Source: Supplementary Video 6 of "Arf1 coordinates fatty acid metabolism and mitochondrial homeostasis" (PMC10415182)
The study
The authors examine what the small GTPase Arf1 does in mitochondrial dynamics and fatty acid metabolism, in budding yeast (Saccharomyces cerevisiae) and in mammalian cells.

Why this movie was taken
It is the wild-type control at 37 °C, to be compared with wild type at 23 °C and with cells lacking ARF1 at both temperatures. Living cells express the mitochondrial protein Tom70 fused to mCherry, shown in greyscale; cell outlines are not labelled. Cells were grown to mid-log phase at 23 °C and shifted to 37 °C for 30 min before imaging. Movies were acquired over 2 min by sequential imaging; the frame interval is not given, and many frames in the file are repeats. No scale bar or clock is seen in the frames supplied. The authors' arrows mark events they scored: white for fission, yellow for fusion.

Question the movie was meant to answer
How do the mitochondria of wild-type cells behave over time at 37 °C, and do any of them divide or join?

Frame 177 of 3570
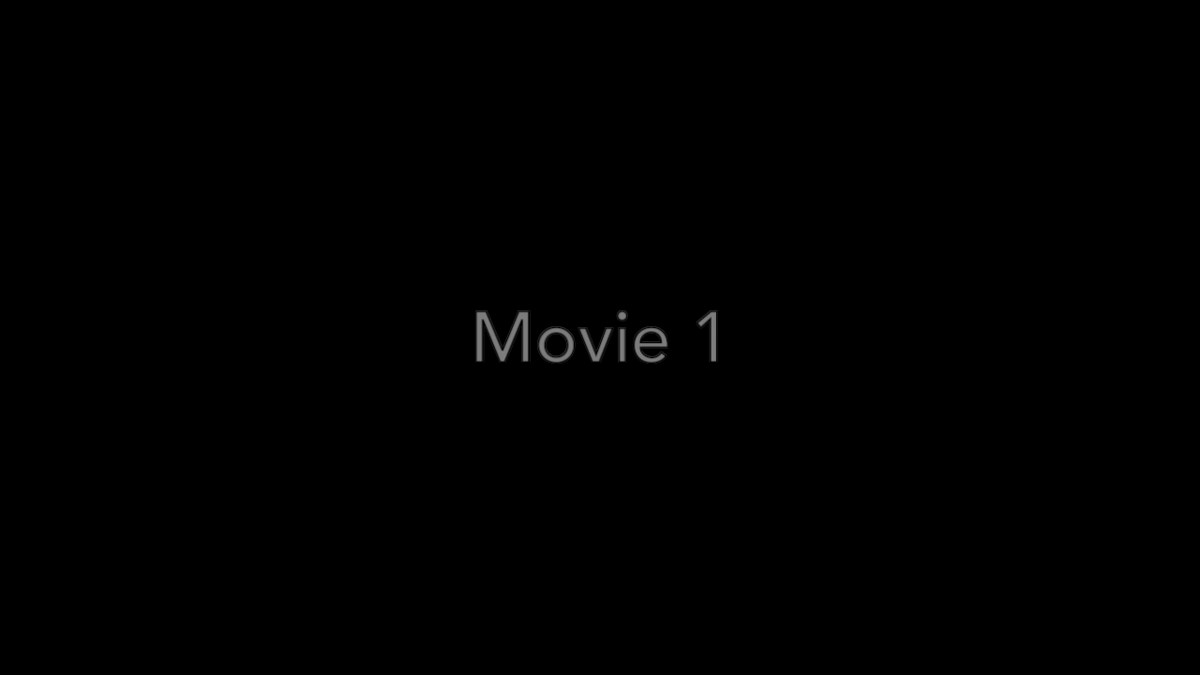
Budding yeast cells keep their mitochondria as a branched network of tubules, mostly just beneath the plasma membrane, and in other work this network is known to be remodelled continually by opposing reactions. The dynamin Dnm1, recruited by Fis1 and its adaptors, constricts tubules, and the intermembrane-space protein Atg44 is needed to complete the cut (PMC11423663). Fzo1 joins outer membranes and Mgm1 joins inner membranes, with Ugo1 linking the two steps. Roughly balanced rates keep the network connected while letting it mix its contents and pass mitochondria along actin cables into the bud.

Tom70, an import receptor in the outer membrane, carries the mCherry here, so the signal traces the mitochondrial surface. A lasting break would suggest fission and a lasting join fusion, although tubules that merely touch or leave the focal plane can mimic either, and outer-membrane label cannot prove that the matrix has mixed.

Arf1 is best known for recruiting coats to Golgi membranes; the study asks whether it also influences mitochondrial dynamics. These wild-type cells, with Arf1 intact, set the baseline after 30 min at 37 °C, a mild heat stress that could itself alter the network.

The mitochondria's state cannot yet be judged: this frame is only the "Movie 1" title card, with no cells in view.

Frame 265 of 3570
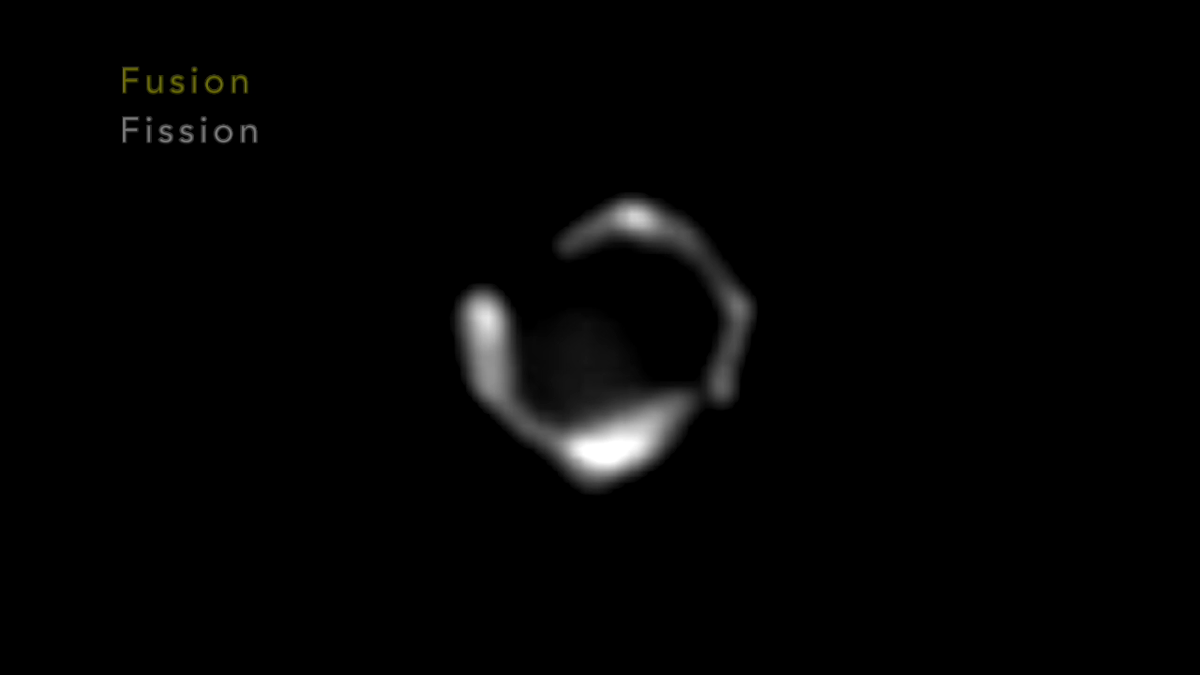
This wild-type cell, after 30 min at 37 °C, still keeps its mitochondria as long tubules rather than scattered fragments, so the heat shift has not shattered the network here. Tom70-mCherry outlines two elongated stretches that curve around a dark interior, as expected for mitochondria lying along the cell cortex.

One stretch is slender and fairly even. The other has a thick free end, a narrow neck and a much brighter, swollen section, where several tubules probably overlap or bundle, or where the mitochondrion is locally wider; Tom70 enrichment is less likely.

The two stretches nearly meet at one pair of ends, across a very narrow, dim gap, and are well apart at the other. The close pair is a natural place for fusion, but could equally be a recent cut or a connection running out of focus. With only this starting state visible, and no arrow yet, neither fission nor fusion can be claimed.

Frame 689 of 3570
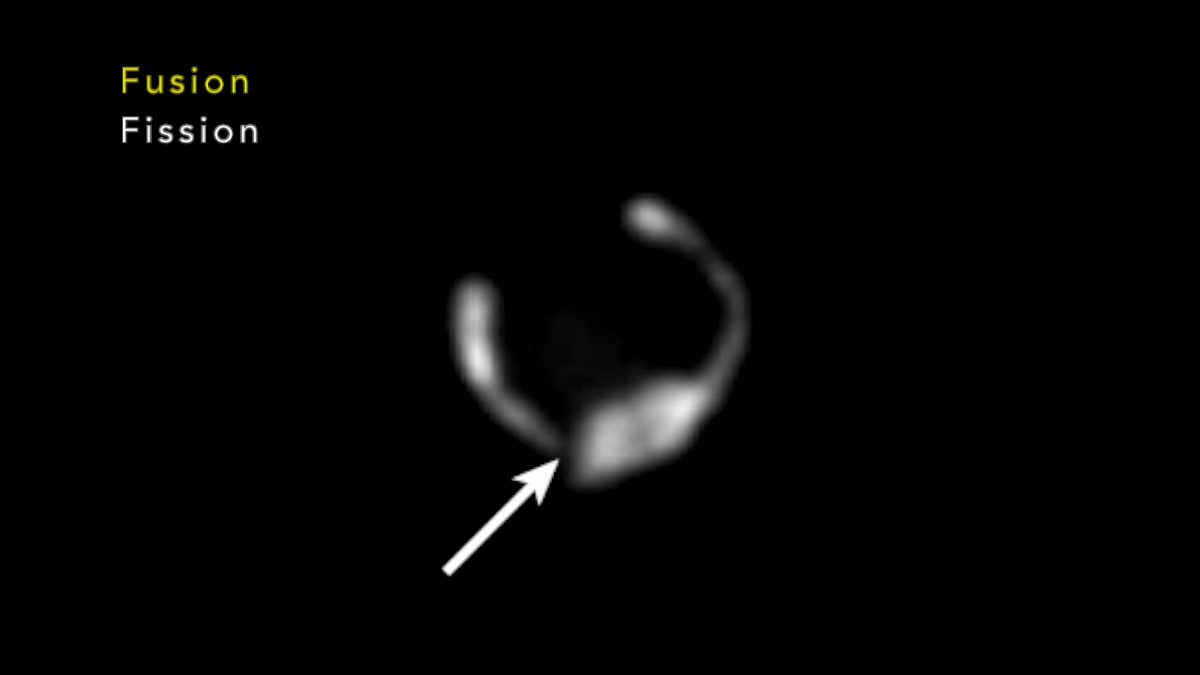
The mitochondrion appears to divide at its narrow neck, the site the authors score as fission: the slender arm stays attached to the bright, swollen part for most of the interval, then tapers to an end with a thin dark gap beside it. The late, local break fits Dnm1 constricting and cutting the tubule, though Dnm1 is not labelled, and the gap must persist to exclude a link dimming or leaving focus.

Meanwhile, the near-touching ends on the opposite side of the swelling come together early and stay connected, so the slender stretch now runs into the swelling. This could be fusion, but no fusion arrow marks it, and contact or a refocused link would look the same.

The swelling spreads and later resolves for a time into a ring, favouring a looped tubule or perforated sheet over a solid bulge. Early in the interval the slender stretch's far free end also reaches out toward the side of the thick arm, stops just short across a narrow dark gap and then draws back, so close approach did not lead to joining there.

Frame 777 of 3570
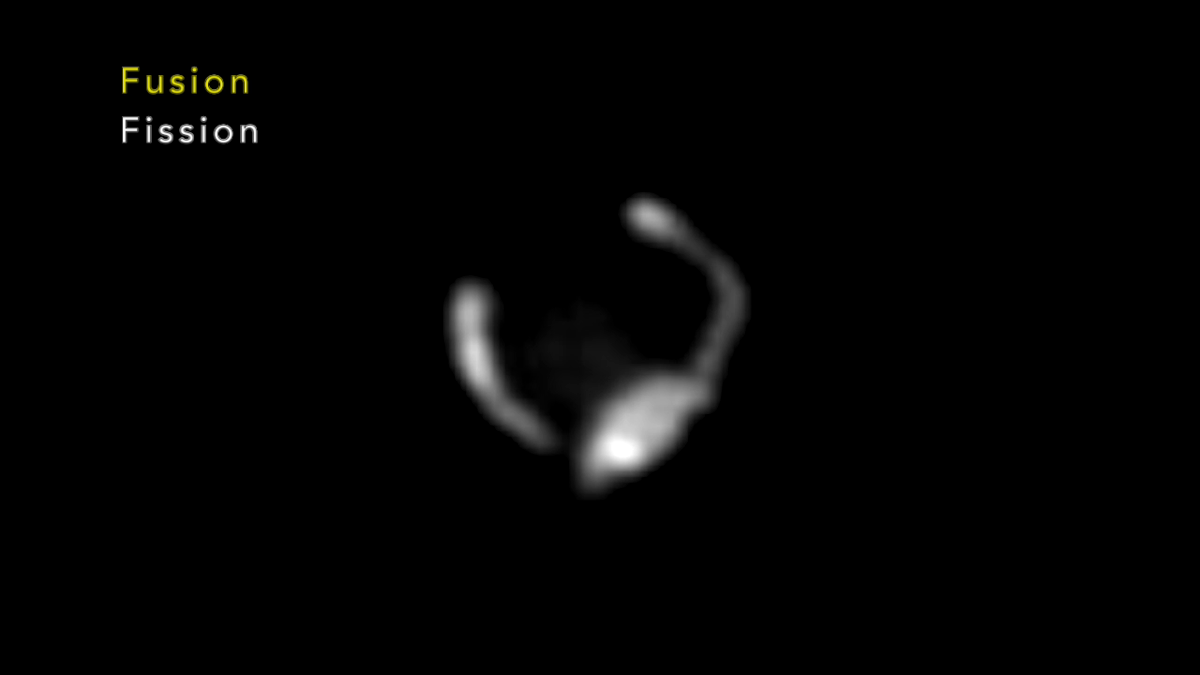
The two mitochondrial pieces now stay apart, which strengthens the case for fission. Apart from one moment early on when the ends almost touch again, the gap persists and widens a little as the severed arm's tip rounds off and draws back. A cut tubule would do this as its membranes reseal and tension or movement along the cortex separates the ends. A thin link out of focus is now less likely, though not excluded, and no rejoining is seen.

The swollen part becomes more compact, and an intense Tom70 spot appears near its cut side and persists. The membrane is probably folding or stacking there, or a tubule is turning along the viewing axis; rapid Tom70 import is an unlikely cause over so short a time. The swelling keeps a tapered tip beside the break, while its other end still runs into the slender stretch. That lasting continuity is compatible with the earlier possible fusion, but does not prove it.

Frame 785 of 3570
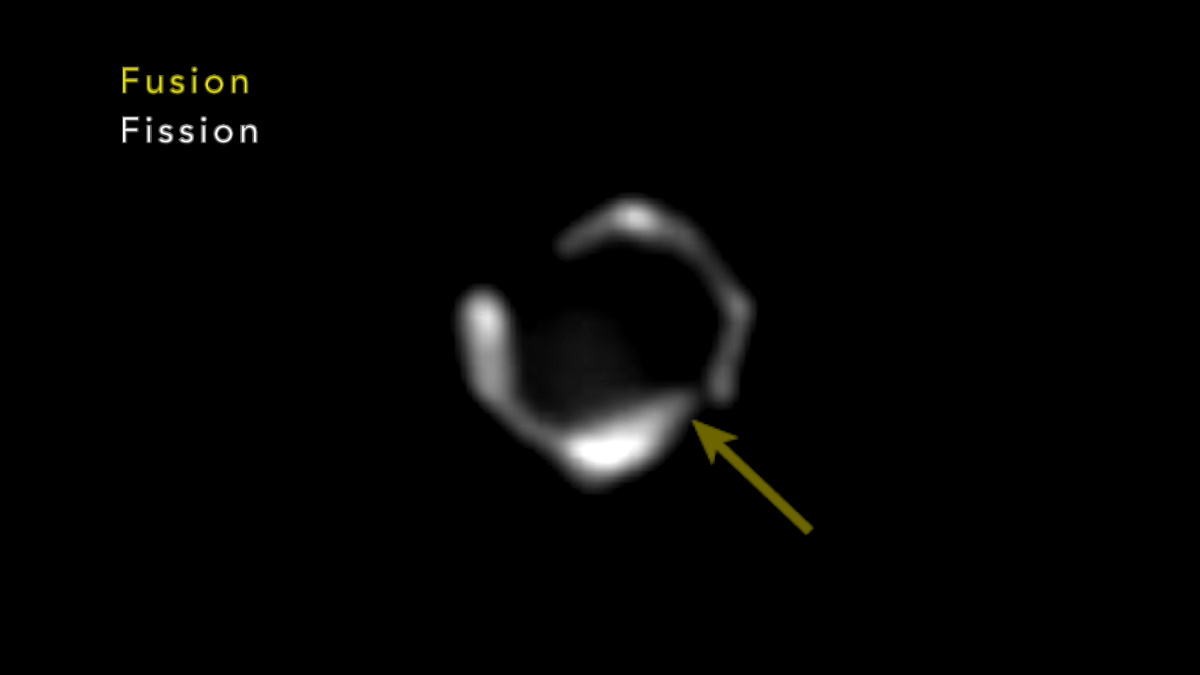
The mitochondrion has not rejoined at its cut neck. The sequence has almost certainly been replayed from its start, because the thick arm, narrow neck, swelling and separate slender stretch all return in one step to their opening arrangement, which no living network would do.

The authors now mark the narrow gap between the swelling's tapered tip and the end of the slender stretch as a fusion site. This updates my earlier remark that no fusion arrow marked that contact. The two ends are still separate here, so this is the state before joining. Fzo1 on the facing outer membranes could already be tethering them, but neither Fzo1 nor any tether is visible.

Together with the contact that formed early and lasted in the first pass, the scoring strengthens the case for fusion. If so, this mitochondrion joined at one end of the swelling before dividing at the other, suggesting that both activities operate at 37 °C. Matrix mixing remains untested.

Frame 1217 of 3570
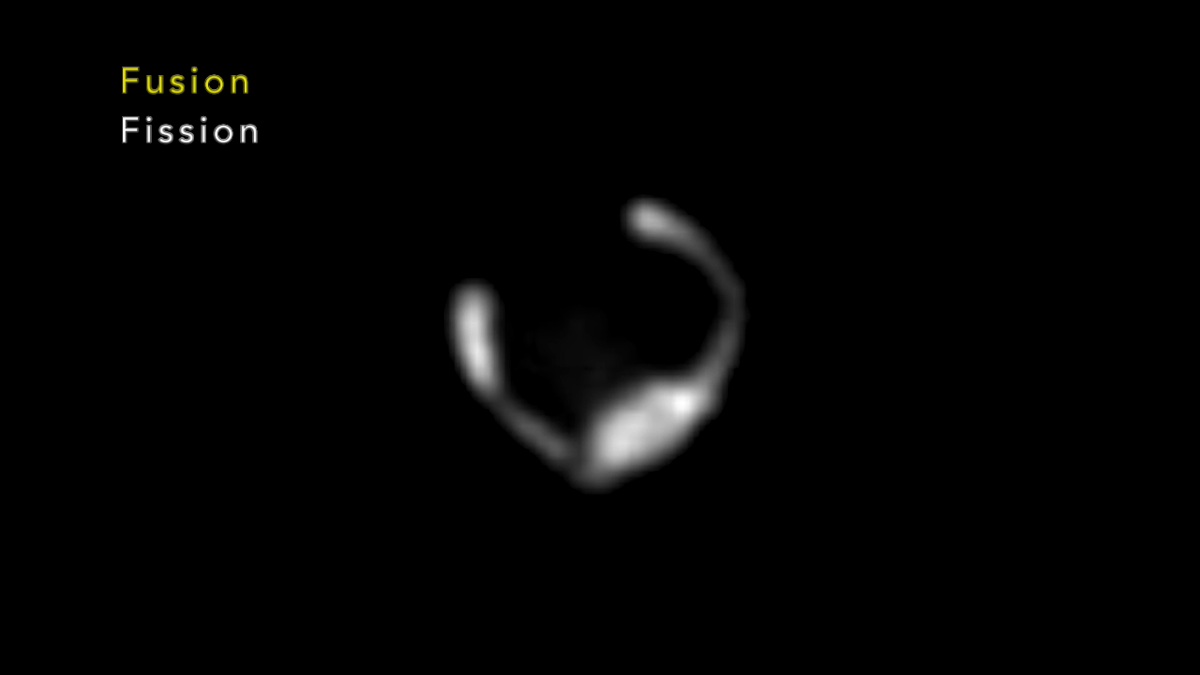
The mitochondrion joins at the site scored as fusion, then starts to part at its opposite neck. Because this is a replay, it shows the same events more clearly rather than repeating them independently. The swelling's tapered tip reaches the slender stretch almost at once, and the connection survives all the later reshaping, including the brief ring. That persistence favours Fzo1-driven outer-membrane fusion over a passing touch, though firm tethering could look similar and inner-membrane fusion is untested.

The neck holds through most of the interval, then thins and dims abruptly where it meets the swelling, leaving a narrow, dim gap. Dnm1 constriction is the likely cause, perhaps helped by tension as the swelling shifts toward the slender stretch.

If both events are real, two mitochondria became one and then two again, with the swollen segment passed from the thick arm to the slender stretch. Such partner exchange would redistribute membrane and contents without changing mitochondrial number.

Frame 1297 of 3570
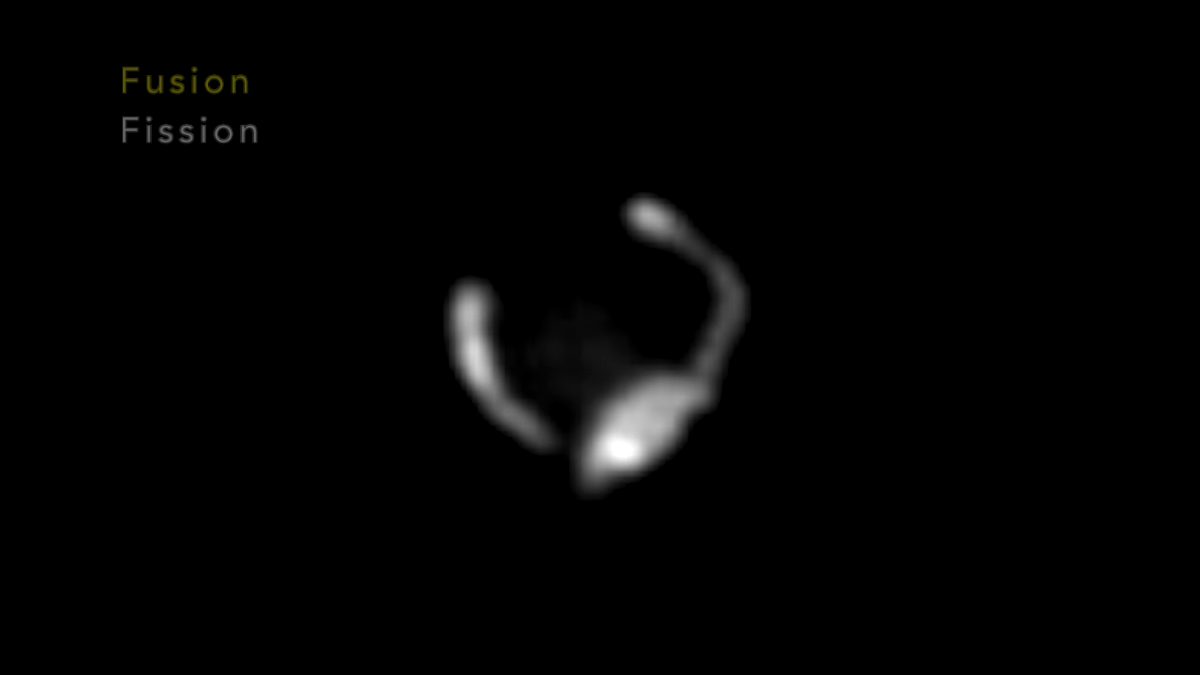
The mitochondrion completes its break at the neck, and the two products stay apart to the end of the interval. The ends are still almost touching at first, then a clear gap opens and persists as the arm's tip draws back slightly and the swelling keeps a tapered end. This is the replay of the break seen earlier, so it is not a second event. Dnm1-driven scission remains the best explanation, though a link too thin or too far out of focus to see is still possible.

The slender stretch stays joined to the swelling even as it kinks, so the scored fusion outlasts the fission. A small shoulder at the junction means that closely overlapping tips cannot be excluded. The stretch also thins briefly behind its rounded free end but does not break.

The brightest Tom70 patch shifts from the joined side of the swelling to the cut side within moments. Folded or overlapping membrane is probably rearranging there; new import would be too slow.

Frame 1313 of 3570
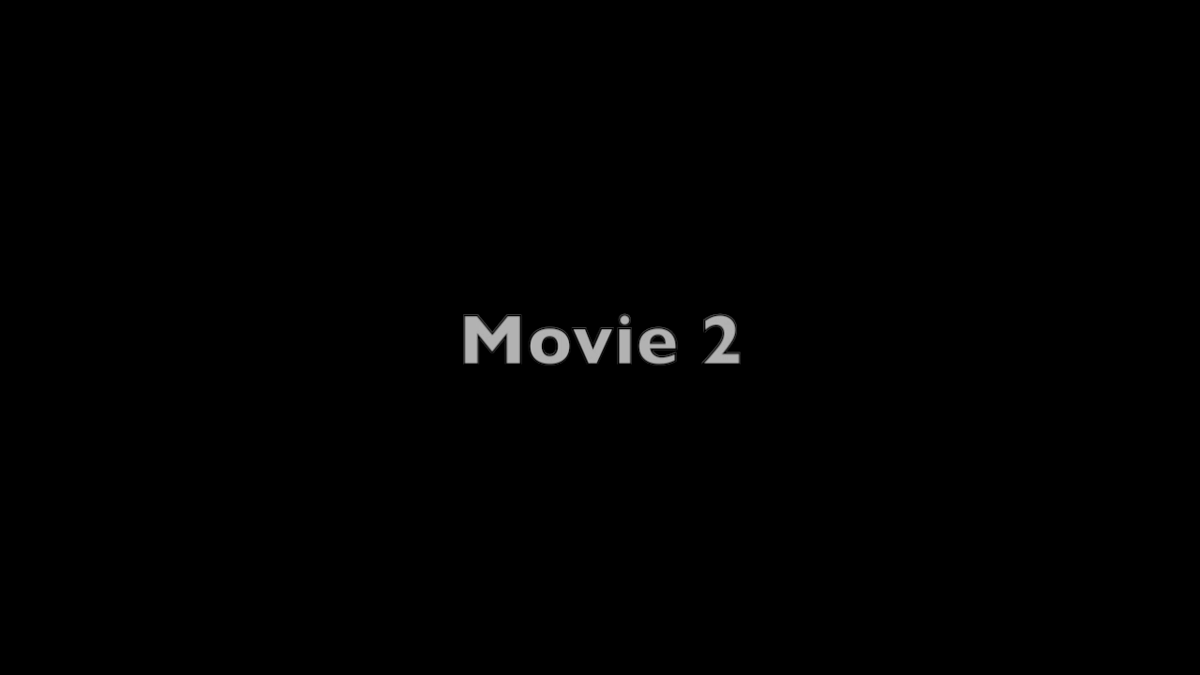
The first cell's mitochondria did nothing new before its record ended: the arm was still separate from the swelling, and the slender stretch still joined to it. Their disappearance is a cut to the "Movie 2" card, which confirms that the file holds more than one clip.

That cell leaves one scored fusion and one scored fission within about 2 min, so wild-type mitochondria with Arf1 present can probably do both after 30 min at 37 °C. One event of each cannot give rates or show that the two are balanced, especially as the authors probably chose a cell with clear events.

The next clip is presumably another wild-type cell under the same conditions, though the card does not say so. Joins and breaks there would be independent evidence, which the replay was not. The most convincing would again be a join that survives later movement or a gap that stays open.

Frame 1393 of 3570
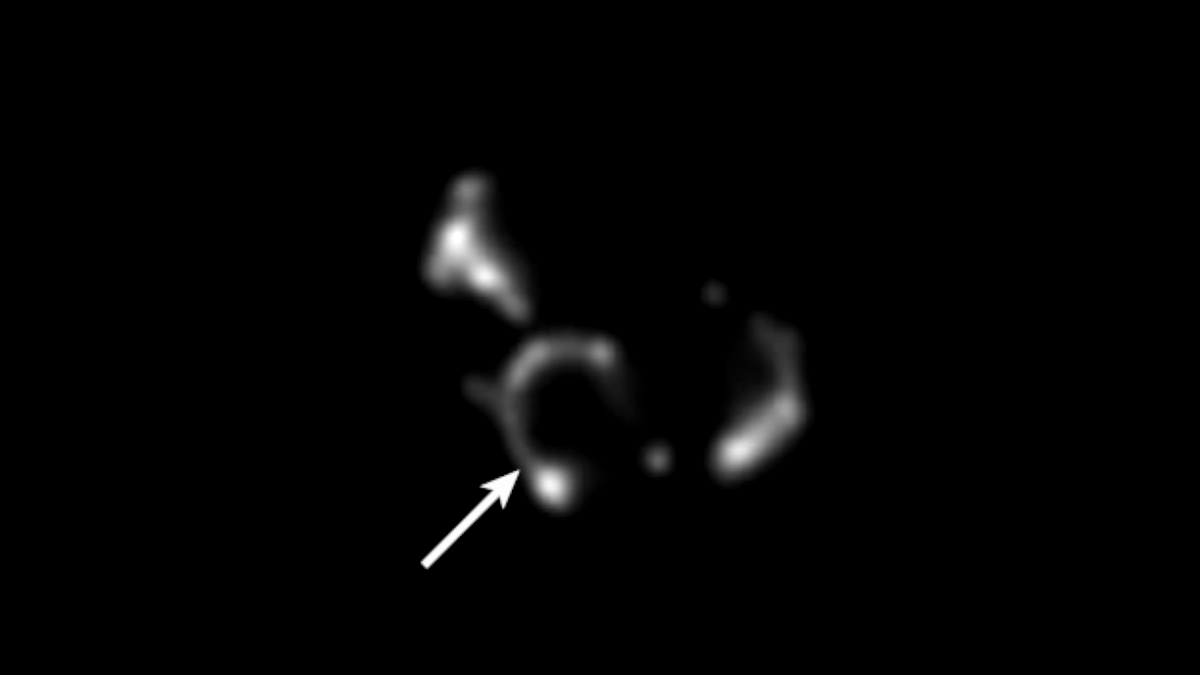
A second set of mitochondria now appears, and its network is more divided than the first cell's: a slender C-shaped tubule with a short side branch, a compact branched cluster, a separate crescent and two small dots. The dots could be true fragments or the ends of tubules crossing the focal plane. Without cell outlines, these pieces may belong to a mother and bud or to neighbouring cells, so the heat shift cannot be blamed for the separation.

The authors score fission where the C-shaped tubule narrows and dims just before a bright, rounded end. The tubule still appears continuous there, so this is the state before any cut. Dnm1 may already be assembling around such a neck, and in other work ER tubules often wrap these sites, but neither is labelled. The cluster's tapered tip also lies very close to the top of the arc. It could be a fusion partner, but carries no arrow.

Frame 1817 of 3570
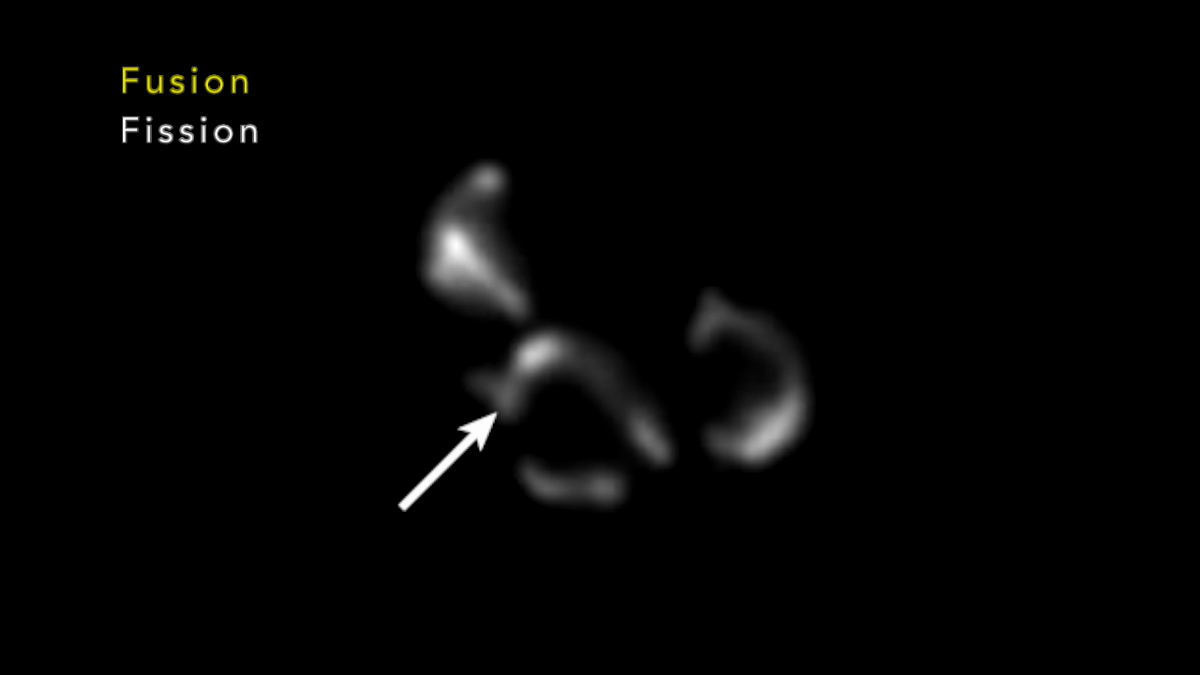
The C-shaped mitochondrion divides at its scored neck: the narrow link to the rounded end fades away early, then the arm shortens abruptly to a stump beside the side branch. Apart from one brief near-touch, the gap stays open to the end of the interval, which favours Dnm1 scission with release of tension over a dim link, though part of the arm may have tilted out of focus. The severed bulb spreads into a short, dimmer rod, probably a tubule that had been standing along the viewing axis and now lies flat. The rod's far end then meets the C's opposite arm for about eight images before drawing away. No arrow marks this contact, which could be docking, a short-lived fusion or mere overlap.

The two dots now look more like tubule tips than fragments. The crescent reaches one, nearly parts from it and then joins it lastingly, and the C's opposite arm becomes continuous with the other. Dim stretches may simply have come into focus; fusion is possible but unmarked. The cluster's tip stays close to the arc without joining, so proximity alone does not bring about fusion here.

A second fission arrow now marks the stump, appearing just after the near-touch. It could mark the retracted cut end or a coming break nearby, but no second cut is clear yet.

